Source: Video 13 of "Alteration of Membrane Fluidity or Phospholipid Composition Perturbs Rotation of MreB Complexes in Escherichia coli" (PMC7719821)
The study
The authors ask whether membrane lipid composition and fluidity influence the localization and motion of MreB, a bacterial actin in the Rod complex that synthesizes peptidoglycan, in living Escherichia coli.

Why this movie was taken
FabB is needed to make unsaturated fatty acids. In strain RU1822 chromosomal fabB is deleted and fabB is supplied from an arabinose-inducible plasmid. This movie is taken to be the with-arabinose (+FabB) condition, the comparison for cells without arabinose. Green is MreB-msfGFP (sandwich fusion), reporting where MreB is. Log-phase cells lie on an M9 agarose pad. Single panel, 21 frames; the printed counter runs from 0 to 60, probably seconds (about 3 s per frame; unit not printed). No scale is given.

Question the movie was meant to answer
How is MreB distributed in cells of this strain, and does its position change over time?

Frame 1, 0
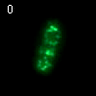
MreB in this *E. coli* is gathered into discrete membrane patches rather than a continuous coat. MreB-msfGFP forms spots and short bands along the cell body, several running across or obliquely to the long axis, while the outermost poles are comparatively dim. This fits what is known from other work: MreB polymerizes into short, curved double filaments that bind the inner membrane directly, are depleted from the strongly curved, anionic-lipid-rich poles, and align roughly around the circumference. There they guide the Rod complex (RodA, PBP2, RodZ and partners), whose insertion of new peptidoglycan drives the filaments around the cell and keeps it a rod.

FabB matters because it supplies unsaturated fatty acids, whose kinked chains keep the bilayer fluid. With arabinose presumably feeding plasmid-borne *fabB*, the membrane should be near normal, so this movie tests how MreB is placed and moves before that supply is lost.

A dimmer gap near mid-cell separates two MreB-rich halves. It could be a future or late division site, or the junction of two daughters, but it is only slightly dimmer than the space between patches inside one half and the cell outline barely narrows there, so it may simply be a stretch without filaments. The diffuse signal between patches may be unassembled MreB or out-of-focus filaments. Motion cannot be judged from one frame.

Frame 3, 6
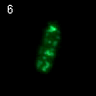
MreB filaments are making small, local moves while the overall pattern holds. The same MreB-rich zones persist in both halves, but neighbouring patches change their spacing. Near the outer end of one half, the oblique band and the transverse band beside it close up into a wedge. Beside the dim gap, a connected arc resolves into a spot and a separate elongated patch, already parting by clock 3. In the other half, scattered spots near the far end become a more continuous zigzag.

If the counter is in seconds, such short shifts suit Rod complexes travelling around the cell at the tens of nanometres per second reported elsewhere in *E. coli*, powered by peptidoglycan synthesis rather than by MreB treadmilling. Two steps cannot yet separate directed travel from jitter, or from filaments assembling and breaking up. The bands that appear to join may only overlap below optical resolution.

The diffuse signal falls across both halves, probably from bleaching, so dimming alone should not be read as MreB leaving the membrane.

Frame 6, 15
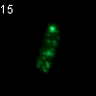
MreB assemblies are separating and regrouping within a few seconds, while the zones they occupy stay put. Near the outer end of one half, the wedge loses its side-reaching tail by clock 12 and becomes a compact, rounded patch by clock 15. It stays bright while the surroundings fade, so the filaments there have probably drawn together or come to overlap, though loss of the tail by disassembly would look similar.

In the other half, the zigzag parts into an elongated patch and a second one nearer the pole, which changes its tilt. That favours the earlier caution that the zigzag was separate filaments lying close together. The broad patch across from it also resolves into two spots, helped by the falling diffuse background.

Small sideways steps have also begun in the first half. A faint mid-body spot edges away from one side of the cell while the two patches beside the dim gap edge toward that side, each by under 0.1 µm if the cell is about 1 µm wide. The large cluster across the gap stays in place, so whole-cell drift does not explain the steps. Neighbouring filaments moving independently around the cell, each with its own synthesis complexes, could produce this, but no patch has yet travelled far enough to prove directed motion.

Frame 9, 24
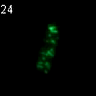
MreB filaments are moving across the cell, in opposite directions in different places. Beside the dim gap both patches shift toward one side, the farther one fading as it nears the cell edge, while the small mid-body spot travels the other way. At about 1 µm cell width and a counter in seconds, the brighter gap patch and the mid-body spot each cover roughly 0.1 µm in 9 s, within the 10–40 nm/s expected of Rod complexes (PMC7089770). Drift of the whole cell cannot carry them opposite ways.

Near that half's outer end, the compact patch opens. A faint spot at the cell edge extends inward by clock 18 and strengthens by clock 24 into a transverse band joined to the bright core, which shifts away from that edge. The band brightens while the cell fades, so bleaching cannot explain it; a filament coming round from the side into better view is likely, though new MreB assembly could look similar.

In the other half, the inner part of the tilted patch nearest the pole detaches and moves sideways over successive frames, joining a spot near the side to form one of two parallel, roughly transverse bands; the polar spot stays behind. These stepwise paths are as expected if peptidoglycan synthesis drives MreB around the circumference.

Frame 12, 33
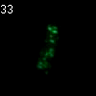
MreB filaments in neighbouring tracks are still travelling in opposite directions across the cell. In the half with the brighter outer end, the small mid-body spot moves steadily to one side while the elongated patch beside the dim gap shifts the other way and turns more transverse. Whole-cell drift cannot do both. If the cell is about 1 µm wide and the counter is in seconds, the spot covers roughly 0.13 µm in 9 s, near the reported speed of synthesis-driven MreB. Independent Rod complexes, each running either way around the circumference, would explain this. If the image mixes the near and far faces of the cell, filaments circling in one sense would also appear to pass each other in opposite directions.

At that outer end, the bright core and transverse band part into three patches, so these were probably separate filaments lying close together.

In the other half, the triangular cluster breaks into spots, while the two parallel bands persist near the side without travelling further. They may have stalled, or be moving in depth where the wall curves away. The patch opposite them turns diffuse, more than its neighbours, so bleaching alone is a poor explanation; disassembly or a focus change could contribute.

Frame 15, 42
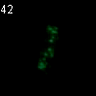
MreB filaments in neighbouring tracks are still crossing the cell in opposite directions, now with steady steps that look like transport rather than jitter. In the half with the brighter outer end, the small mid-body spot advances sideways in every frame while the patch beside the dim gap moves the other way and becomes compact. Assuming a 1 µm cell width and a counter in seconds, that is roughly 20 and 10 nm/s, plausible for Rod complexes driven by peptidoglycan synthesis. The compaction may be a filament turning or a bundle shortening.

Across the gap, the cluster opens into three spots as the one nearest the gap shifts sideways and another stays, so mobile and nearly static MreB sit side by side.

Nearer that pole, the two parallel bands shift inward and blend into one mass. Permanent stalling now looks unlikely, although filaments arriving from around the side could look similar. The polar spot almost disappears, through bleaching, disassembly or loss of focus.

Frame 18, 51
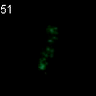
MreB filaments keep crossing the cell along their separate tracks. In the half with the small mid-body spot, that spot advances to one side while the patch beside the dim gap moves the other way, stretching transversely by clock 51. This re-elongation makes the compaction at clock 42 look more like a change in orientation or overlap than lasting bundle shortening. Across the gap, the nearest spot also keeps moving sideways in small, same-direction steps. With the earlier width and time assumptions, all three travel at roughly 8–12 nm/s, still plausible for synthesis-driven Rod complexes. A neighbouring spot near the side barely moves.

Toward that half's outer end, the blended bands gather into a compact patch that brightens by clock 48 and stays bright while most other signal fades. Bleaching cannot cause this; filaments have probably converged, though local assembly or a focus change is possible. In the opposite outer zone, the core and the transverse band similarly give way to one central patch by clock 45, while the third patch at the side persists.

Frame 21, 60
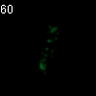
MreB filaments keep to their separate tracks to the end. The small mid-body spot advances until clock 57, then slows close to the cell side, where a faint, almost stationary spot had sat earlier; the two may now overlap, and a circumferential path turns into depth there, so this need not be a true stall. The patch beside the gap moves the opposite way until clock 57 and then holds, while the nearest spot across the gap keeps moving in small, same-direction steps. On the earlier assumptions, these shifts average about 9–15 nm/s, still plausible for synthesis-driven Rod complexes.

In that second half, the compact outer patch opens by clock 60 into a bright arm along one side and a weaker opposite arm, so its filaments had probably overlapped rather than fused. The polar spot returns, so bleaching alone cannot explain its earlier loss; refocusing or reassembly could. In the opposite outer zone, the central patch and side spot align into an oblique band.

Over the movie, MreB stays patchy within lasting zones, and the patches that can be followed longest travel almost at right angles to the long axis, as expected of movement around the circumference.

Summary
MreB in *E. coli* forms short filaments on the inner membrane that guide the Rod complex. From other work, this complex's peptidoglycan synthesis drives the filaments around the cell and keeps it a rod. Here MreB-msfGFP begins as spots and short bands in two halves separated by a dim gap (clock 0).

Over the next 60 counts, probably seconds, MreB rearranges locally within lasting zones. Near one outer end, a wedge compacts by 15, opens by 24 as a band extends in from the cell edge, forms three patches by 33 and an oblique band by 60. From about 6 to 57, a small mid-body spot crosses most of the visible cell width one way while the patches beside the gap cross the other. Across the gap, one spot moves sideways from 33 to 60 as a neighbour near the side barely moves. In that half's outer zone, bands blend at 42, compact by 48 and open by 60. Displayed signal falls by about 90%, probably mainly by bleaching, so it does not measure MreB loss.

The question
MreB is distributed in discrete patches and transverse or oblique bands, with dim outermost poles. Its position does change: the patches that can be followed move almost at right angles to the long axis, some in opposite directions, at roughly 9–14 nm/s on average if the cell is 1 µm wide and the counter is in seconds. That overlaps the 10–40 nm/s expected of *E. coli* Rod complexes (PMC7089770). Other patches stay nearly still.

The movie answers this well for one cell: patchiness and directed, probably circumferential, travel are clear, but that synthesis drives it is unproven. The companion movie, taken to be the same strain without arabinose, shows MreB patches that keep almost the same arrangement for the whole 60 counts once slight drift is allowed for. That contrast fits a membrane effect on MreB motion, and in *B. subtilis* a less fluid membrane slows MreB (PMC7360373). It is one cell each, and the arabinose labels are inferred.

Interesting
1. Neighbouring MreB patches travel in opposite directions (6–57). Rod complexes may choose direction independently, or the image may mix near and far faces of a cell whose filaments circle in one sense. I am sure of the opposite shifts, less of the cause. TIRF, which sees one face only, with and without the PBP2 inhibitor mecillinam, would test both direction and drive.

2. Across the gap, nearly static MreB sits beside a moving spot (33–60). Elsewhere only about a third of *E. coli* MreB patches in rich medium show directed motion (PMC5467245). The static filaments may lack active synthases, or opposing complexes may hold them in balance. I am moderately sure they are static within half a minute. Two-colour imaging with PBP2 or RodA and longer tracks would test this.

3. The central gap stays poor in MreB while MreB persists beside it. It may be a division site, the junction of two daughters, or only a stretch without filaments, since space inside one half is nearly as dim and the outline barely narrows. I am unsure of its identity. FtsZ and membrane labels, with imaging through division, would decide.

